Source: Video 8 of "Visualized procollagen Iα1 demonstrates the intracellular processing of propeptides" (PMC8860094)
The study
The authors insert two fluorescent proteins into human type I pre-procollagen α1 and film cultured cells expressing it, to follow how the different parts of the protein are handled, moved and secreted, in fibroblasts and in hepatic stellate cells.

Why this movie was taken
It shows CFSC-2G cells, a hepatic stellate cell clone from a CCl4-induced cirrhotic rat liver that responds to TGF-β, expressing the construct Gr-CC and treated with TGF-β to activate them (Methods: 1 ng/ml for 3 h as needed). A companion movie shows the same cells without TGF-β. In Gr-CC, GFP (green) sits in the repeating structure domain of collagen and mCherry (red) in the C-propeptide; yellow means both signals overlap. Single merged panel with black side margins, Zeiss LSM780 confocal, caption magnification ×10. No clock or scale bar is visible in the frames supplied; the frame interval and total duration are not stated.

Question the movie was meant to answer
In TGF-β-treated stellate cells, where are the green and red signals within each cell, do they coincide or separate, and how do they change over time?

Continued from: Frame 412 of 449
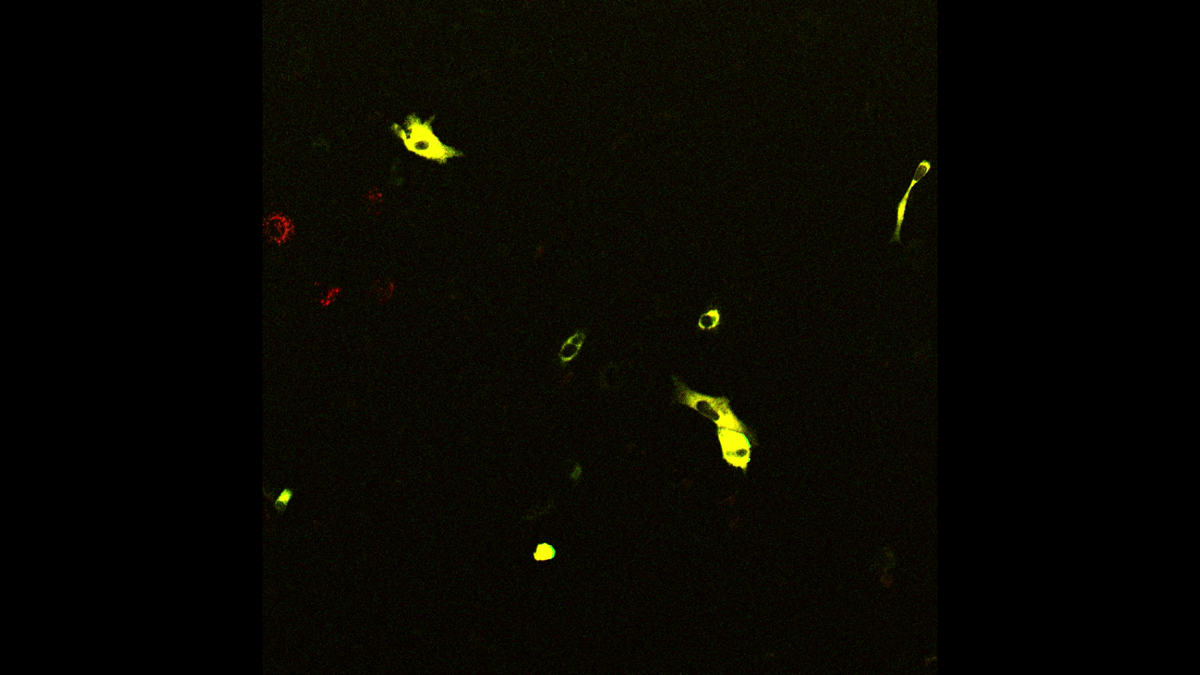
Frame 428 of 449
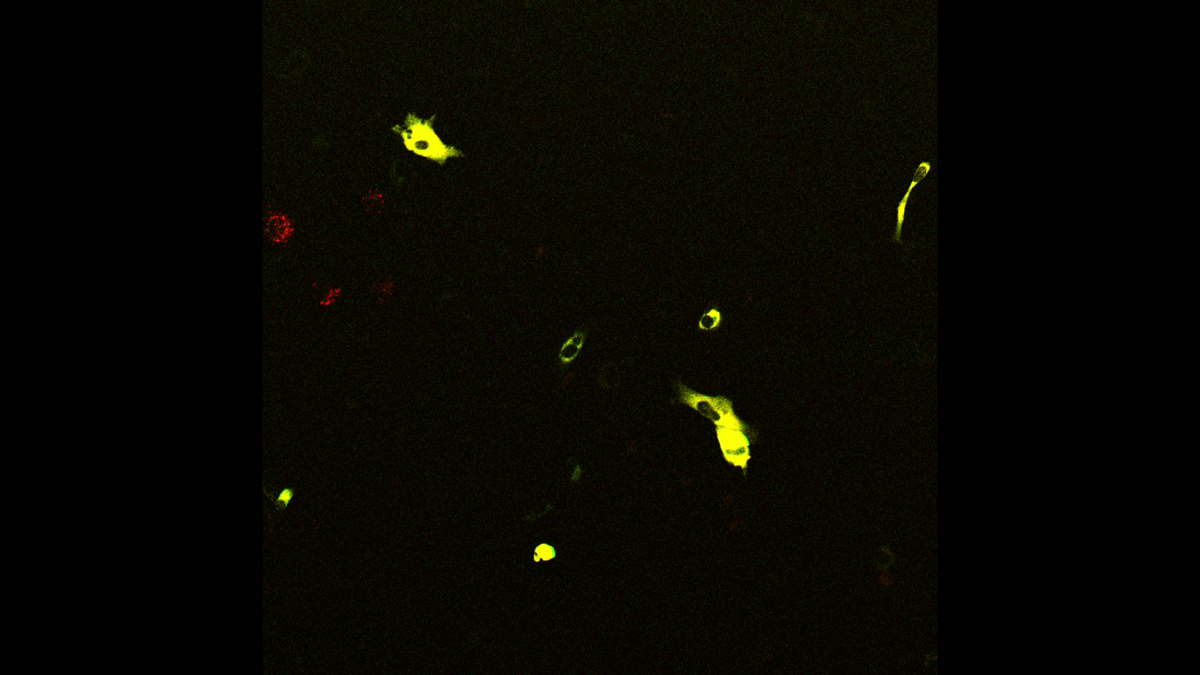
The compact stellate cell pushes out a small basal lobe again, separated from the body by a dark notch, so the retraction I noted last time was only temporary. Repeated appearance and loss of lobes on a cell that stays whole fits recurrent blebbing under cortical tension, although tilting or early death remains possible. Two new images arrive, one near the start and one at the very end, and the lobe is present in both.

In the spindle cell's very bright neighbour, the clearing flattens into a dim band partly crossed by tagged cytoplasm, probably through ER shifting over the nucleus. Its lower edge becomes more jagged and its thin point reaches slightly further, so that process has not been withdrawn. The spindle cell keeps its veil past the contact. The small ring cell carries more procollagen on one flank, consistent with ER redistribution.

Two mCherry-dominated cells now show grains across their former clearing or as a diffuse patch, which fits vesicle movement or refocusing. They gain no GFP, and no secretion or new tag separation is resolvable.

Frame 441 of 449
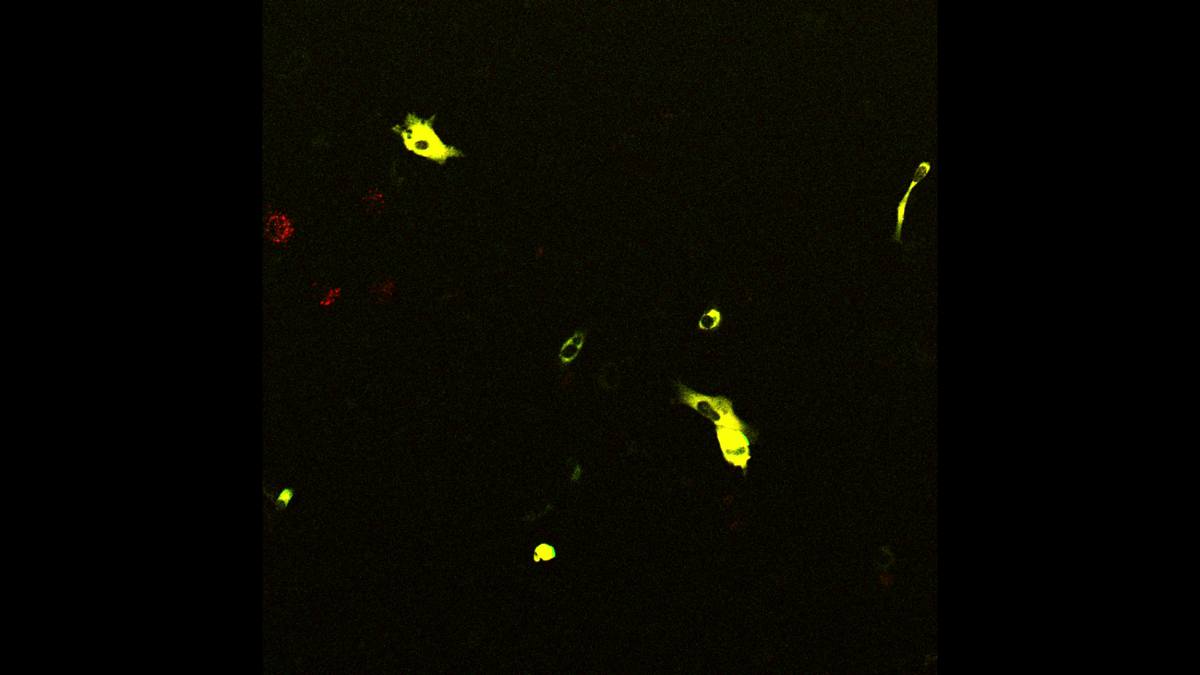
The stellate cells show no detectable change here: the compact cell keeps its basal lobe and dark notch, the spindle cell's very bright neighbour keeps its partly crossed clearing, and the GFP-weighted cell keeps procollagen around both dark spaces. Even the fine grains of the mCherry-dominated cells hold their pattern, although vesicles would normally be expected to shift. This is therefore most likely one recorded image being held, and it cannot show that the bleb has stabilised or that procollagen traffic has paused.

The tag distribution is also unchanged, with both tags together in the strong expressers and no GFP gained by the mCherry-dominated cells. The interval adds no evidence for or against secretion, cleavage or a TGF-β effect.

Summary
These hepatic stellate cells express doubly tagged procollagen α1. Procollagen normally assembles in the rough ER, passes through the Golgi and is secreted; C-propeptide removal occurs around or after secretion. The movie holds 30 recorded images, most for 15 frames, and is black from 443, so cells change in common steps and quiet stretches between steps mean nothing. Throughout, the strong expressers keep both tags in ER-like cytoplasm around dark nuclei, with no resolvable export. A steady pool could still be turning over.

The main changes are in cell shape. The spindle cell's bright neighbour draws its free end in and moves along it, shortening by about a fifth by 428, mostly in 68–173 and 263–353 with a pause between. A faint mCherry strand at its base is left behind. The compact cell loses its first lobe by 113, forms basal lobes at 353–383 and again from 413, and stays whole. The spindle cell probes with a forked fan (203–233) and a veil (158–218, then from 338). The small ring cell loses its tail by 113. The GFP-weighted cell grows from about 25 to 37 pixels long while narrowing. The large spread cell's nucleus turns by about 60°, mostly after 98. mCherry-dominated cells begin with grainy rings or arcs, and some rings fill inward.

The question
The movie answers partly. In strong expressers, GFP and mCherry overlap throughout the cytoplasm and stay together, as expected for mostly intact procollagen, but clipping (nearly half of the compact cell) could hide partial separation. The GFP-rich rims on the two brightest cells are absent from dimmer ones, so they are probably a detector effect. Between cells the tags do differ: dimmer cells are GFP-weighted, while a separate group carries almost only mCherry in perinuclear grains, which rearrange without gaining GFP. No cell passes from overlap to separation, so the movie does not show cleavage under way. In the GFP-weighted cell the mCherry:GFP ratio drifts from about 0.60 to 0.67 as GFP falls about 9%, opposite to C-propeptide loss and possibly GFP bleaching. The untreated companion has one bright expresser and no mCherry-dominated cell at the same display threshold, but one field per condition cannot establish a TGF-β effect.

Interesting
1. The mCherry-dominated cells persist as a separate group, though two of the four dim clearly. Their grains could be lysosomes in which GFP is quenched or degraded, retained or recaptured C-propeptide fragments, or autofluorescence. Procollagen I does reach LAMP1-positive lysosomes in other cells (PMC6331724). Persistence is certain; the cause is not. Image untransfected cells, stain LAMP1, neutralise lysosomes with bafilomycin, and blot for mCherry fragments.

2. GFP weighting follows dimness: the unsaturated mCherry:GFP ratio is about 0.6 in the GFP-weighted and capped cells, 0.75 in the small ring cell and 0.9 in bright spread ones. This could mean C-propeptide loss, but unequal detection is at least as likely. Compare with a directly fused GFP–mCherry control, and blot fragments.

3. The bright neighbour shortens toward the spindle cell, and by 353 their signals merge along the contact. Shortening is fairly certain; active pulling is a guess, and one cell sliding over the other would look similar. Label membranes and cadherins, image in z, and inhibit myosin II with and without TGF-β.

4. The compact cell's first lobe spans about six recorded images. Typical blebs retract in 1–2 minutes (PMC4632591), so if images are minutes apart this is a slower cortical deformation or rolling, not ordinary blebbing. Stating the frame interval would decide.

